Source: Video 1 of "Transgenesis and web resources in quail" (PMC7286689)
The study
The authors make transgenic Japanese quail by injecting plasmids with a lipid transfection reagent into the bloodstream of embryos, to reach circulating primordial germ cells. They describe three fluorescent reporter lines and a community website.

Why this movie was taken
It is a proof of concept for live imaging with one line, TgT2(CAG:NLS-mCherry-IRES-GFP-CAAX), in which a CAG promoter, meant to be active in all cells, drives GFP targeted to the cell membrane and mCherry targeted to the nucleus. Green is presumably the membrane GFP and red the nuclear mCherry; the caption does not state the display colours. A single living embryo, 2 days old (E2) and not otherwise treated, is filmed in a custom egg incubator at 38°C under a Leica Thunder Imager Model Organism stereo microscope with a 1x lens. One panel; one image every 10 min for 12 h according to the caption (the file seems to hold somewhat more distinct frames than this gives). No clock or scale bar is visible in the first and last frames.

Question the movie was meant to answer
What changes in the shape and organisation of the whole embryo can be followed over about 12 h with this reporter line?

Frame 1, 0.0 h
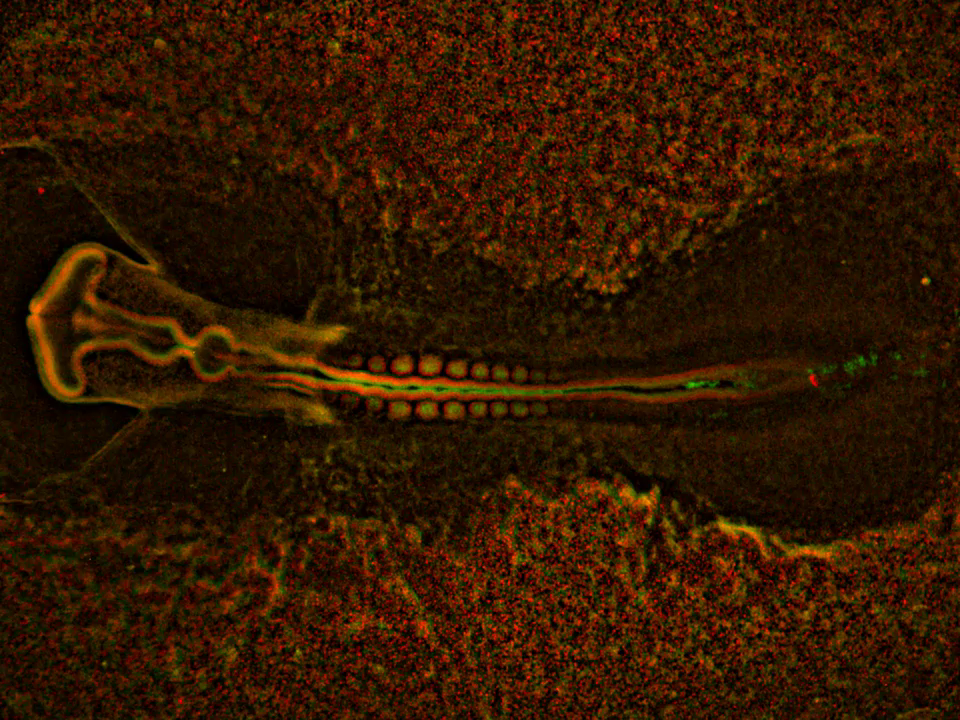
This is a whole quail embryo turning a nearly flat sheet into a head, a neural tube and a segmented trunk. The neural plate folds and closes into a tube, while presomitic mesoderm on either side divides into paired somites from head to tail. Behind them, the node, primitive streak and surrounding progenitors add tissue, so the body lengthens tailward while the front is already forming organs. Because CAG should drive membrane GFP and nuclear mCherry in every cell, brightness mainly reflects how densely cells are packed and how many layers lie in the light path, rather than cell identity. The untreated embryo tests whether the line can report these shape changes for 12 h.

About eight somite pairs are distinct, fitting roughly HH9–10. The forebrain has pushed out broad optic vesicles, and a midline notch at its tip probably marks the closing anterior neuropore. Behind it, constrictions separate the midbrain from a rounded swelling, probably anterior hindbrain. The trunk neural walls are closely apposed, but farther back they diverge toward unfinished neural plate and the streak region. The paired wedges beside the hindbrain are probably folds flanking the anterior intestinal portal; a heart cannot yet be made out. Around the thin area pellucida, the area opaca is dense with mCherry-positive nuclei.

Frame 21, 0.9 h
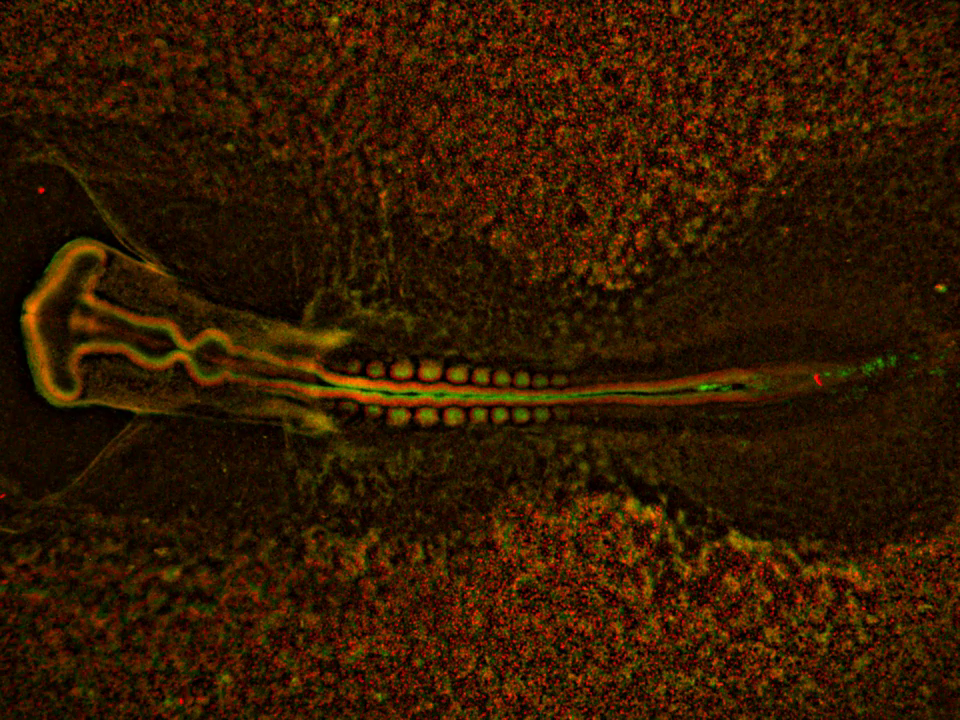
The embryo keeps closing, segmenting and lengthening from head to tail. The caudal neural folds draw together: their walls, which flared toward the streak at the start, now form a narrower taper, probably through apical constriction and medial convergence of the plate. At the forebrain tip the midline notch becomes shallower but remains a distinct cleft, so the anterior neuropore may be sealing but has not visibly finished.

Presomitic mesoderm adds about one faint somite pair behind the last, in keeping with the 90 min per somite reported for chick beyond the fifth somite (PMC11025740). The streak region moves tailward by about half a somite length, the somites barely move and the head tip creeps forward, so the axis stretches by 2–3% within the hour, mostly behind the somites. A small mCherry-bright speck between the folds and the streak lags behind this moving tissue, so it probably lies on a covering membrane rather than in the axis.

Beside the somites, clustered cells in the area pellucida become more distinct, and the smooth rim of the area opaca breaks into patches. These are possibly angioblasts and blood islands assembling the early vascular plexus, but this ubiquitous reporter cannot identify them.

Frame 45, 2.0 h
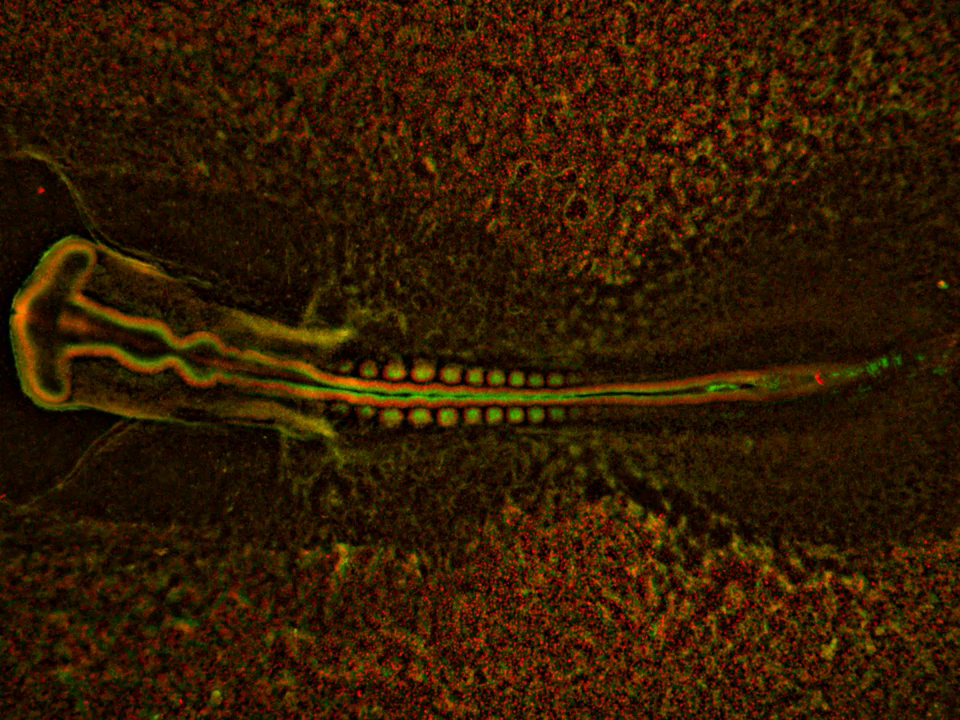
The brain is remodelling its hollow interior while its overall length hardly changes, and the trunk keeps segmenting. At the constriction ahead of the presumed hindbrain swelling, the neural walls touch until about 1.3 h and then separate to leave a continuous lumen. The swelling becomes longer and shallower, and the walls behind it undulate slightly, possibly early rhombomere boundaries. Bending of the epithelium may contribute; strong fluid pressure is less likely, because in chick both ends of the neural tube stay open until around HH13 (PMC7618324). A changing focal level as the head lifts could also alter the apparent lumen width.

The head and somites shift headward together by about a third of a somite length, the head slightly further, while the streak region drifts tailward. Most of the lengthening is therefore behind the older somites. The paired wedges hold their place as the somites shift headward past them, as expected if the foregut extends and its portal moves back along the axis.

Presomitic mesoderm adds about one more faint somite pair, and older ones stay compact. The caudal neural slit has hardly shortened, so closure there is slow. Cell clusters in the area opaca look more cord-like around dark gaps, consistent with vascular plexus assembly.

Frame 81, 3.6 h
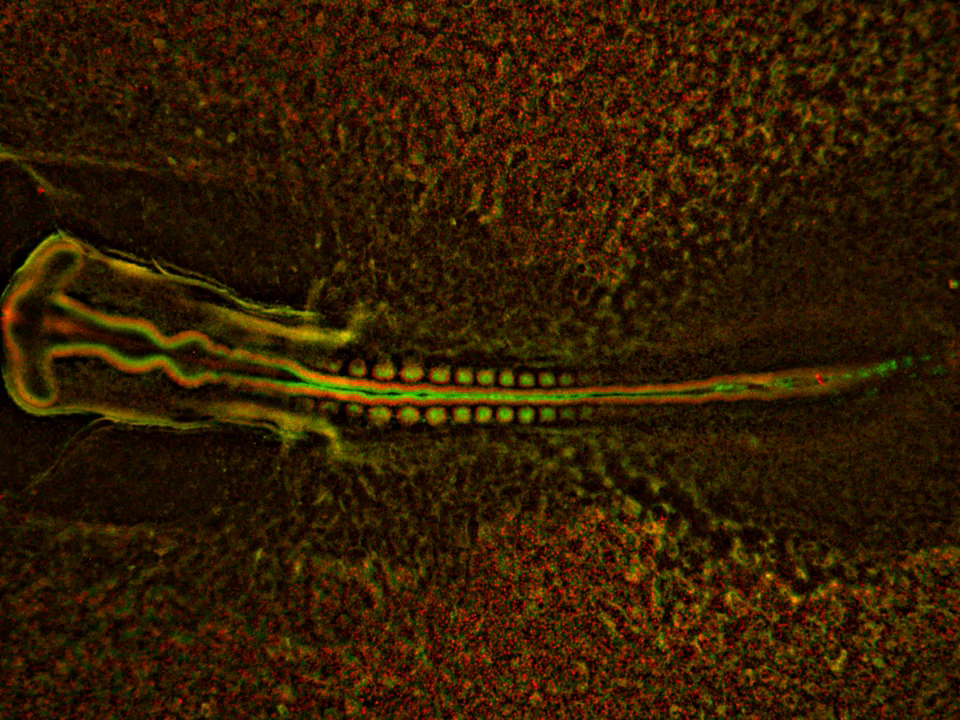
The axis is lengthening mainly behind the somites, where it is drawn out in both directions. The head and the whole somite series shift headward together by about 0.4 of a somite length, while the caudal neural folds and streak region move tailward by almost as much, so the tissue between them stretches. Convergence and progenitor addition from the caudal region are likely drivers, and presomitic mesoderm releases about one more somite pair.

The wedges barely move as somites slide past them, further supporting foregut extension. Thin sheets beside the head resolve into several wrinkled lines, possibly folds of ectoderm and proamnion as the head lifts free.

Just ahead of the first somites, membrane GFP strengthens at the midline, which could mean that apical surfaces are pressing together, although GFP also rises across the whole field. Temporary closure of the spinal lumen has been proposed to help fluid pressure enlarge the brain in chick, but dye injected at HH11–13 passed along the whole lumen (PMC7618324), so this remains only a possibility. The caudal slit narrows slightly, and cells beside the wedges align into a clearer, probably vascular, mesh.

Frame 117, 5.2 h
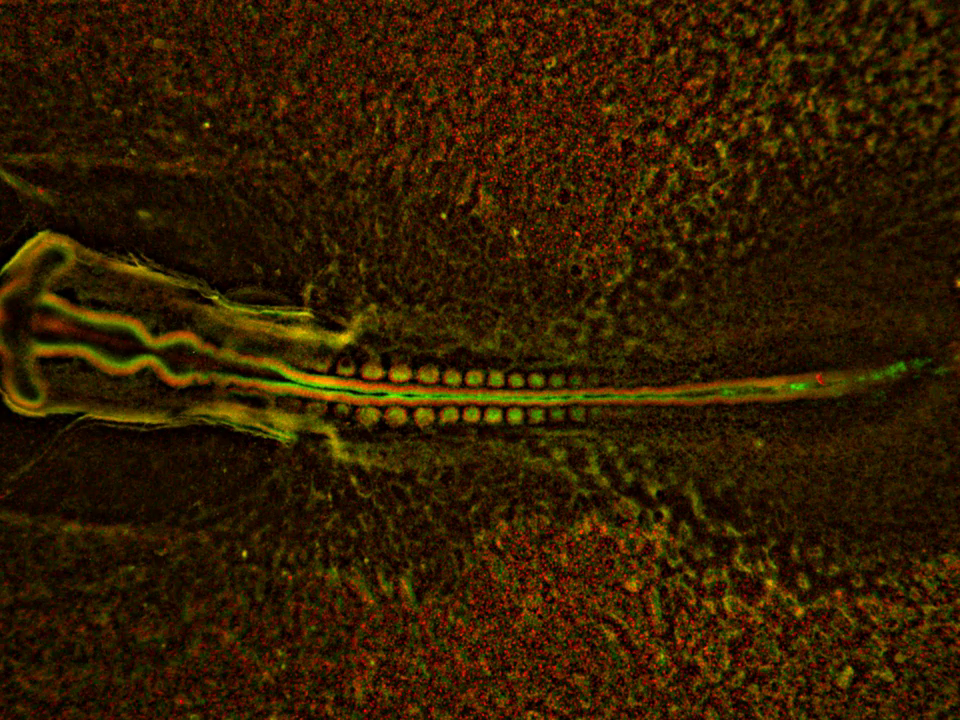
The axis still lengthens behind the somites, while the brain does not. The somites slide headward by roughly half a somite length and the caudal folds and streak tissue move tailward by a little less, pulling out the region between. The optic vesicles advance slightly less than the somites, so the brain moves headward with the trunk rather than extending, although the forebrain tip is now out of view. Presomitic mesoderm releases about one more pair, keeping the earlier pace.

The brain's lumen stays open, but a dark slit now shows between the neural walls beside the first somites, so the earlier hint of spinal occlusion gains no support; focus could contribute. Beside the hindbrain, a faint rounded rim emerges on one side by about 5 h, possibly the heart edging into view.

Farther back, the open stretch narrows and a midline patch of membrane GFP shifts tailward faster than the walls beside it, as expected if the point where the folds meet is advancing caudally.

Beside the trunk, cells join into clearer rings and cords, and aligned streaks appear in the area opaca, plausibly maturing vascular plexus, though tissue tension could also align them.

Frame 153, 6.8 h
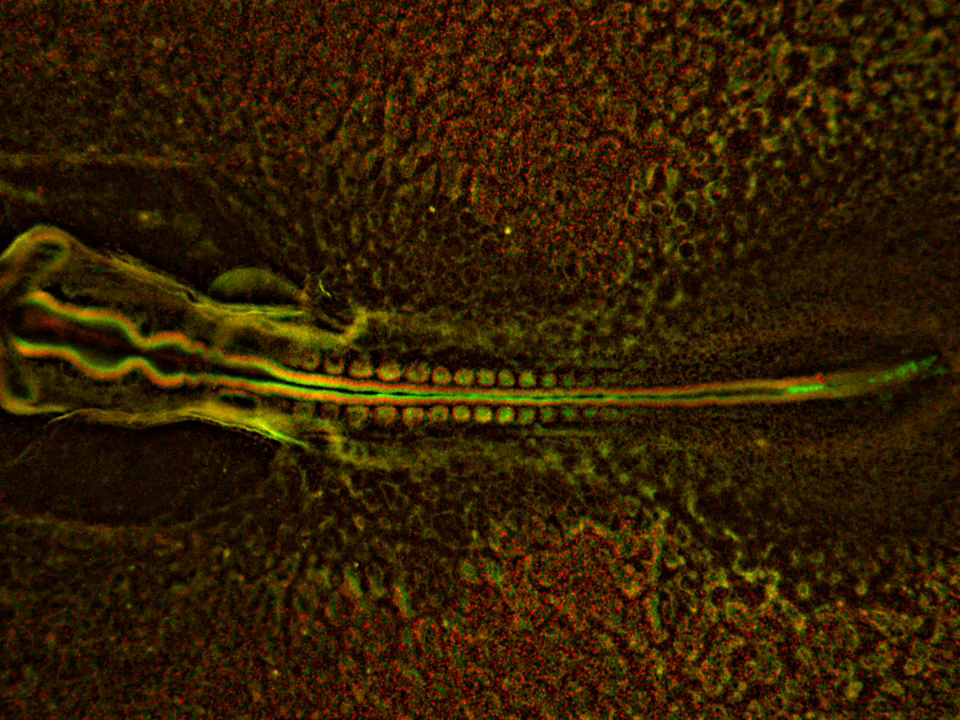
The heart is now bulging out from beneath the hindbrain on one side. What was a faint rim there swells steadily into a smooth dome, with no matching bulge opposite. If this is a dorsal view, shown unmirrored, that is the embryo's right, as expected for the rightward looping that begins around 10-12 somites in birds. In other work, asymmetric myocardial growth, unequal inflow from the two sides and pushing by neighbouring tissues bend and rotate the tube; filling with fluid may enlarge it too. Chick hearts first contract at about 10 somites (PMC6306789), but frames minutes apart cannot show whether this one beats.

The brain and somites shift headward by similar small amounts, under half a somite length, while the caudal neural band and streak tissue move about as far tailward, so elongation is again mainly behind the somites. Presomitic mesoderm releases about one more pair. Membrane GFP strengthens into a compact midline bar in the caudal neural band, supporting continued apposition of the folds. More ring-like outlines appear in the area opaca, consistent with vascular plexus remodelling.

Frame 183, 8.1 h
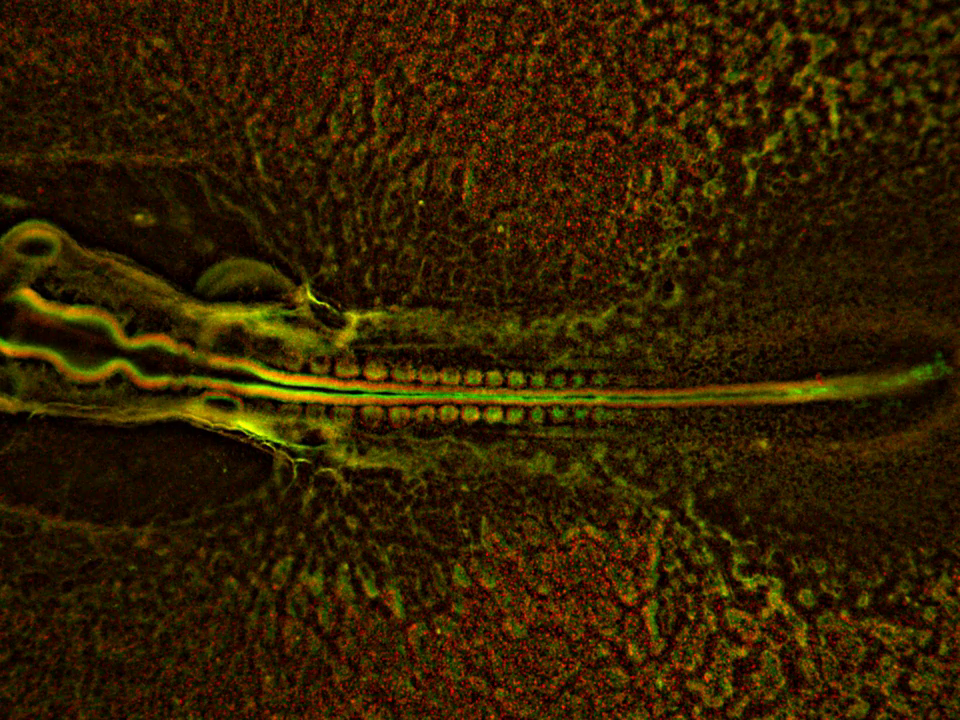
The right optic vesicle appears to be pinching off from the forebrain into a cup-like chamber. Its outline, still elongated at 6.8 h, rounds within the first half hour or so into a ring around a dark lumen, consistent with narrowing of the optic stalk. The left vesicle has mostly left the view, and a slight head tilt could also produce the ring. Beside the hindbrain on the left, an oval cavity gains a sharp rim, possibly the otic pit or a large vessel.

The heart dome keeps bulging rightward and shifts headward with the brain. Brain and somites advance by over half a somite length while the streak region moves tailward by about as much, so tissue behind the older somites gains roughly one somite length, and about one more pair forms.

The midline bar in the caudal neural band loses contrast as membrane GFP brightens through the whole band, so it no longer shows where the folds are sealing. The slit beside the somites lengthens, further against occlusion. In the area opaca, rings give way to thicker branching cords, and streaks converge toward the heart's probable inflow, plausibly future vitelline veins.

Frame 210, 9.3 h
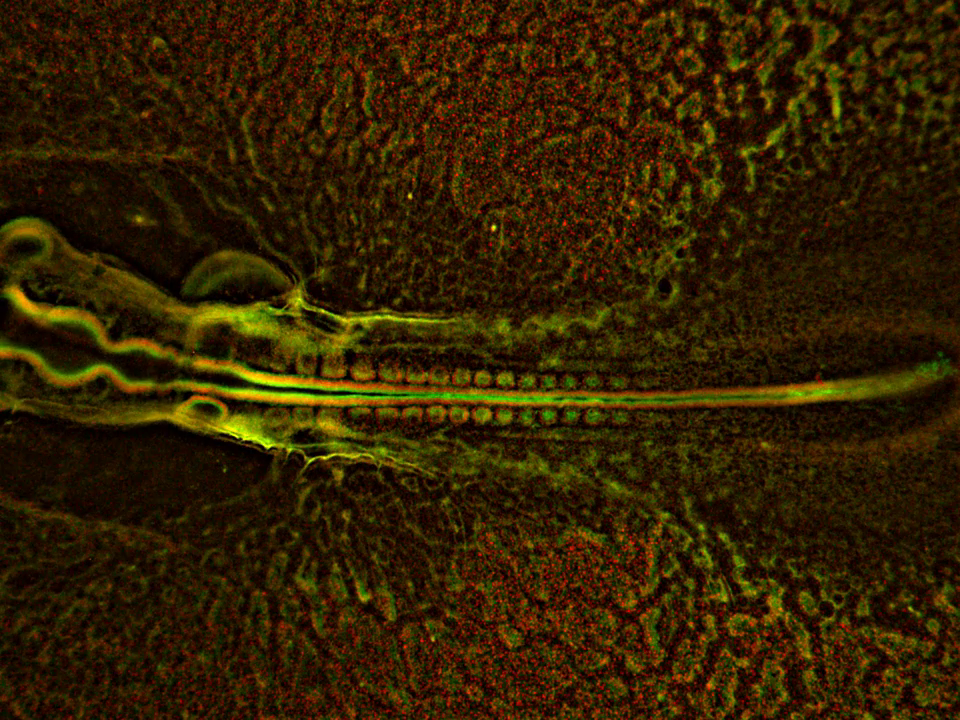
The ear on the left side is probably taking shape as the otic placode sinks inward. The oval cavity beside the hindbrain, just ahead of the somites, steadily gains a thick rim with nuclear mCherry on the outside and membrane GFP lining the lumen. The neural tube has the same apical-basal order, so this favours an otic cup over the vessel suggested earlier, although a tilting head could also bring it into focus. Whether it is still open to the surface cannot be told.

The heart dome enlarges modestly. The constriction ahead of the hindbrain moves headward nearly twice as far as the right optic vesicle, so the intervening brain looks shorter, possibly the start of cranial flexure.

Beside the trunk, sharp creases now run tailward from the wedges on both sides, plausibly advancing body or amniotic folds. The somites shift headward by about half a somite length, while the caudal neural band almost stops drifting and the streak region behind it edges tailward only slightly. The axis therefore still lengthens behind the somites, now mostly through their headward movement, and one more faint pair appears, keeping the earlier pace.

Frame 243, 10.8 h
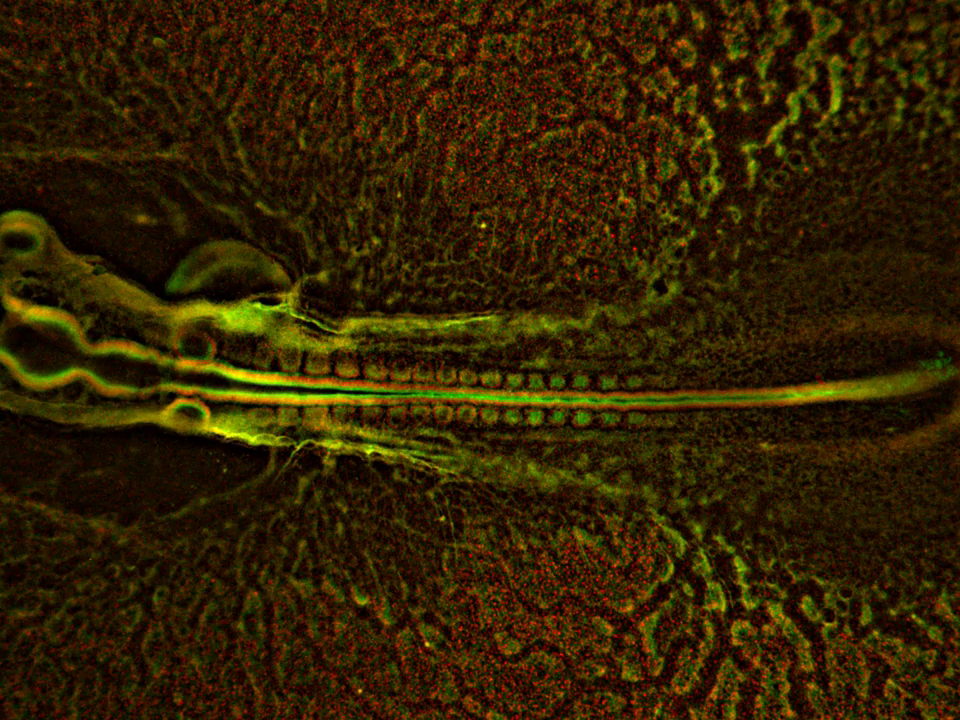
The right ear is now sinking inward opposite the left one. Beside the right hindbrain, a vague dark patch gradually resolves into a ring with a nuclear mCherry rim, level with the left cavity, just ahead of the somites. This mirrored placement strengthens the otic cup reading over a vessel. The right ring is fainter and appears later, possibly because the head is turning or lies at a different depth.

The constriction ahead of the hindbrain moves headward more than the somites, but the right optic vesicle advances less than half as far as the constriction. The brain again foreshortens, and its walls now curve in to outline a rounder chamber, further supporting cranial flexure.

The heart dome lengthens headward while its tailward end stays anchored near the probable inflow. Its membrane GFP and nuclear mCherry arcs begin to disagree from one image to the next, possibly because the wall moves between the two channel exposures. The right-hand crease extends tailward as the somites slide the other way, as expected for an advancing fold. Presomitic mesoderm adds about one more pair, and the somites shift headward by over half a somite length while the caudal neural band stays nearly still, so the tissue between them stretches.

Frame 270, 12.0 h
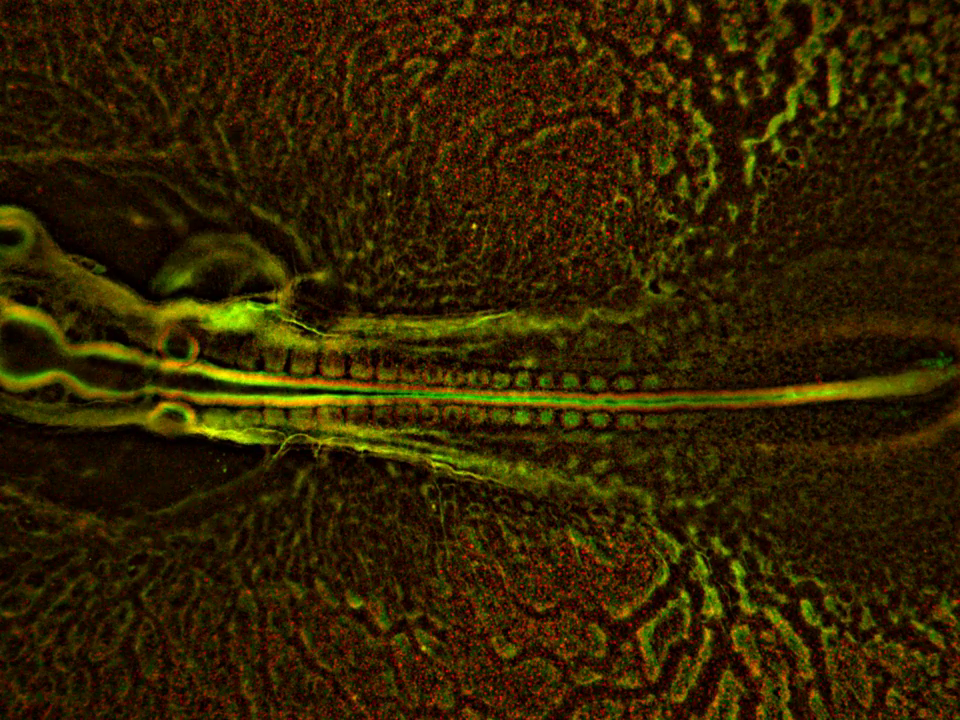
The heart is probably beating, and its movement has become visible. The outer and inner arcs of its dome shift between frames, and the membrane GFP and nuclear mCherry arcs swap order, while the neural tube keeps its steady apical-basal order. If the two channels are captured one after the other, a contracting wall would be caught in different phases. Chick hearts first contract at about 10 somites (PMC6306789), so beating may have begun earlier; frames this sparse cannot give its onset or rate. The dome also extends headward from its anchored base, where a rounded dark space opens, possibly part of the venous inflow.

The right otic ring sharpens until both ears show enclosed lumens, favouring paired otic cups. They and the midbrain constriction move headward faster than the right optic vesicle, so the brain keeps foreshortening as flexure would predict.

The creases extend tailward, the left one most, as the somites slide headward by about half a somite length. One more pair forms, giving roughly 16–17 and matching about HH12. The caudal neural band follows the somites headward only slightly, so the axis behind them still stretches.

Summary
An embryo builds its body from head to tail: neural folds close into a tube, presomitic mesoderm divides into somite pairs, and caudal progenitors extend the axis. This embryo began with about eight distinct somite pairs and ended with roughly 16–17, close to one pair per 90 min on the nominal 12 h scale. From about 1 h the older somites slid headward, and until about 8 h the caudal neural and streak tissue slid tailward, so lengthening was mainly behind the somites. The open caudal neural folds narrowed to a closed-looking band. The brain lumen opened by about 2 h without the brain lengthening; after 8 h the brain foreshortened, probably from cranial flexure. The heart emerged on the presumed right side from about 5 h and kept enlarging, consistent with looping. The right optic vesicle rounded into a ring by 8 h. Probable otic cups became distinct on the left by 9.3 h and the right by 10.8 h. Creases spread tailward beside the trunk by 9.3 h, plausibly body or amniotic folds. In the area opaca, scattered cells became rings and then branching cords, probably vascular plexus.

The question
The movie answers it partly, and well at the level of organ shape. Membrane GFP and nuclear mCherry reveal apical-basal order in the neural tube and ear, so one embryo shows somite addition, caudal closure and brain remodelling (0.0, 2.0 and 6.8 h), heart bulging (5.2–12.0 h), ear formation (9.3 and 12.0 h) and plexus assembly (0.0 against 12.0 h). The steady somite pace suggests that imaging did not stop development, but there is no unfilmed control. The pace itself is uncertain: the file holds about 91 distinct images, which at 10 min each would span 15 h and mean nearly 2 h per pair, slower than the 90 min reported for chick (PMC11025740). The forebrain leaves the view, focus and head tilt confound depth, and single cells in the axis cannot be followed. GFP brightens across the whole field, so local rises need care. The ubiquitous reporter cannot identify tissues or causes.

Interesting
1. The axis lengthened in both directions from the presomitic region. By 8 h the distance from about the eighth somite to the streak region had grown by roughly 30%, while the caudal neural band narrowed by about a third after 0.9 h and the brain did not lengthen. This fits convergence with extension, though fold closure also narrows the band. The mCherry-bright speck near the streak stayed fixed while tissue passed it, so it is not an axis landmark. I am confident of the movement, less so of its cause. Photoconverting cells around the node and tracking them would test this.

2. The spinal lumen beside the anterior somites stays slit-like and open from 5.2 h while the brain chamber remains wide. Brain shape here may not need lasting spinal occlusion, in line with dye passing along the chick lumen at HH11–13 (PMC7618324). My confidence is low, because focus matters and occlusion could be brief or farther back. Confocal sections or dye injected into the brain lumen would test it.

3. The heart's membrane GFP and nuclear mCherry arcs disagree increasingly after about 10 h and swap order between late frames, suggesting beating captured by sequential channels. My confidence is moderate. High-speed single-channel imaging or a calcium reporter, with and without a contraction blocker, would test this.

